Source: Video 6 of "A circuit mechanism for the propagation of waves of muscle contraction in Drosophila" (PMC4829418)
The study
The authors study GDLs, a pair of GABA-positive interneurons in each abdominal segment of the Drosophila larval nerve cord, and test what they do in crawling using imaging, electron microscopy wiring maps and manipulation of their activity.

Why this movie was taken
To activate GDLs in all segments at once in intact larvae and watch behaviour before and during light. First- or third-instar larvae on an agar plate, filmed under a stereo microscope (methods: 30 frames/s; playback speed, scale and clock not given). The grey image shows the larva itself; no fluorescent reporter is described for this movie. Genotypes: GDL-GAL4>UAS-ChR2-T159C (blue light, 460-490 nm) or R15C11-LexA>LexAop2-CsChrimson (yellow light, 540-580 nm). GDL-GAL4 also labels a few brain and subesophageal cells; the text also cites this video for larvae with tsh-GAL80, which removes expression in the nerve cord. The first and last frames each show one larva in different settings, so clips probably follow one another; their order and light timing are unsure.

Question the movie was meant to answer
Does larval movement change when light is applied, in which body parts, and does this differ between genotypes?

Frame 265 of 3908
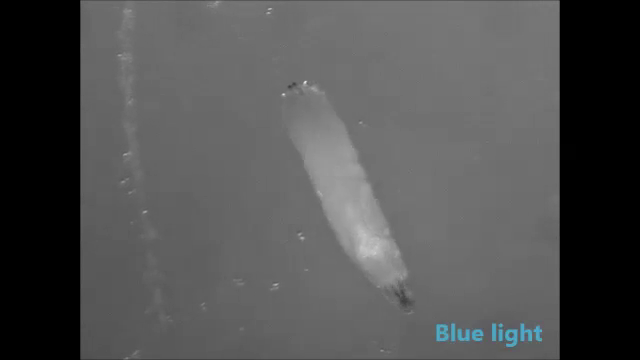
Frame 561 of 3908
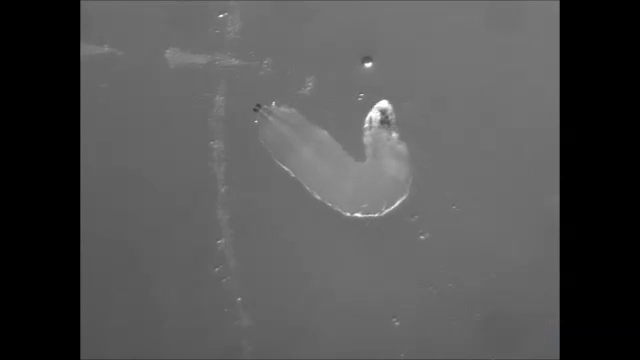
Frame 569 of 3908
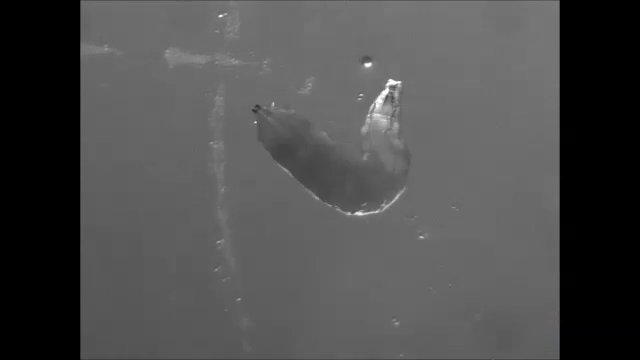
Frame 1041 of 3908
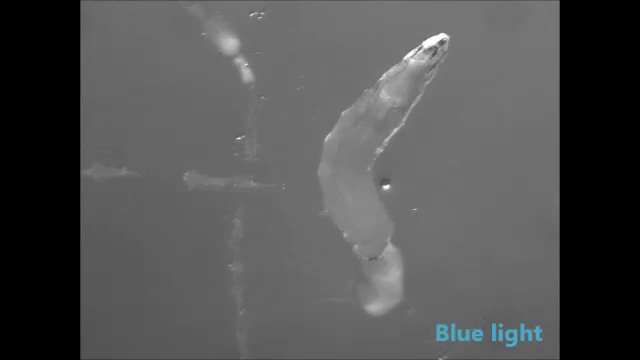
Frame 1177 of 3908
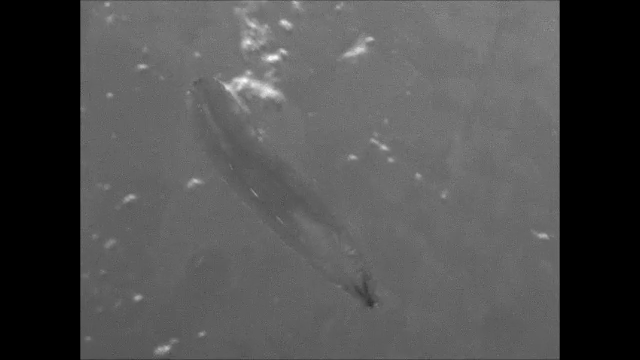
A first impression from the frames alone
Backward stepping appears under light without ATR but not with ATR, so GDL activation may also block the backward escape wave. Seen: the ATR-minus larva moves its tail rearward by about half a body length in abrupt steps in its first light period. The tsh-GAL80 larva backs by about a sixth of a body length. The ATR-fed GDL>ChR2 larva shows no tail step in either direction in two light periods. Established (cited in the notes): blue light can drive backward crawling through head photoreceptors and class IV neurons. Inference: GDL output may gate segmental hand-over in both directions and so override a native backward command. The contrast is weakened because the ATR-minus larva did not back up in its second light period, and each condition has one animal.

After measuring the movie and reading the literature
Activated larva does not back away from light
Under blue light two control fly larvae backed up (in 2 of 3 light periods), while two larvae with their GDL neurons switched on only swung their trunks sideways (0 of 4), a contrast that the source paper already shows in its Figure 7A.

What cannot be tested here comes first: no clip shows whether a backward command was issued in an activated larva, and no head touch or evoked backward wave was filmed during activation. The claim that GDLs override such a command stays untested.

Fruit fly larvae often back away from blue light. GDLs are segmental inhibitory neurons; the question is whether switching them on also removes this retreat. I registered the agar so that stage movement drops out and measured tail motion along the body axis.

Controls backed in 2 of 3 light periods. The larva raised without retinal moved its tail rearward by 0.48 body length in three bouts, with mid-trunk following by 0.41, but did not back in its second period (-0.07). The tsh-GAL80 larva backed by 0.23, more than the first reader stated, then crawled forward while still lit. Larvae with activated GDLs backed in 0 of 4 periods: +0.11 and +0.13 in the third instar, +0.18 and +0.10 in the first instar. In the first instar no rearward run exceeded 0.04 body length, and the same tracker detects its forward crawling in the dark. The activated tails are not still: the trunk swings sideways behind the moving front end.

One larva goes against a complete block. The LexA>CsChrimson animal under yellow light made rearward tail shifts of up to 0.12 body length and ended 0.44 ahead. The clip has no unfed control, so weak activation and real escape from the block cannot be told apart.

The simplest explanation is a relaxed abdomen in which waves of neither direction run. The paper reports immobilised abdomens in 10 of 10 larvae against 0 of 8 controls, and muscle relaxation in dissected larvae. Chance is a serious rival for these clips alone. Two control groups elsewhere back in only 46-57% of larvae under blue light, others in fewer, so two normal larvae would both fail about a fifth to a quarter of the time or more. Videos 7 and 3 do not test it.

The contrast is not new. Figure 7A shows a blue-lit wild-type larva with an arrow for its backward movement directly above the immobilised GDL>ChR2 larva. The abstract says GDLs are needed for both directions, and the Discussion calls them a point of coordination between the two. Only the per-period measurements are added here. The contrast is real in two larvae per group, ordinary in explanation, and already in the source paper.

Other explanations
1. Chance: backing is not obligatory. Two control groups in PMC7605633 show backward waves in only 56.7% (n=30) and 45.7% (n=35) under 5 s blue light; other GAL4 controls there are lower, 33.3-38.1%. At 45.7-56.7%, two normal larvae would both fail about 19-29% of the time, or four independent exposures 3.5-9%; lower control rates make chance likelier, and repeats in one larva are not independent. For: ATR-minus light 2 (-0.07 L). Against: the paper's 10/10 immobilisation. About 20% for these clips.
2. General abdominal relaxation versus a specific gate on backward hand-over: relaxation is simpler (sideways swinging). The movie cannot separate them.
3. Brain/SEZ cells in GDL-GAL4 suppress backing: against, the tsh-GAL80 larva, which retains those cells, still backs -0.23 L. About 3% (n=1).
4. Stage motion, saturation or wrong tail: against, registered background and visible spiracles. Under 2%.
5. Low opsin function in ATR-minus larvae: would only weaken the contrast. Not tested.

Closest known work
Nearest: PMC4829418 (source, opened): same contrast in Figure 7A and the same two-direction reading in Abstract and Discussion. Left as new: only the measured axial tail shifts per light period; no new biology.
PMC7605633 (opened): blue light evokes backward waves through Bolwig's organ and class IV neurons, needing MDNs, in about a third to a half of controls; no match on GDL activation in passages read.
PMC6097840 (opened by keyword): MDNs drive backward premotor A18b and, through Pair1, inhibit A27h; no GDL activation test in passages returned.
PMC6572865 (opened by keyword): intersegmental feedback neurons in both crawl directions; no match for GDL.
PMC8134441 (abstract only): Canon neurons relax body wall muscles and shape backward waves; different neurons.

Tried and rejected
Automatic tail tracking in third instars was rejected because outlines merged with agar marks and picked wrong ends; those tails are hand-read. A first registration run gave no output and was redone. Reading raw tail displacement as stepping was rejected, since the activated tail travels far sideways. Rearward LexA shifts were kept as evidence against, not dismissed. Videos 7 and 3 lack the needed condition. Four searches found no separate paper activating GDLs during evoked backward crawling.

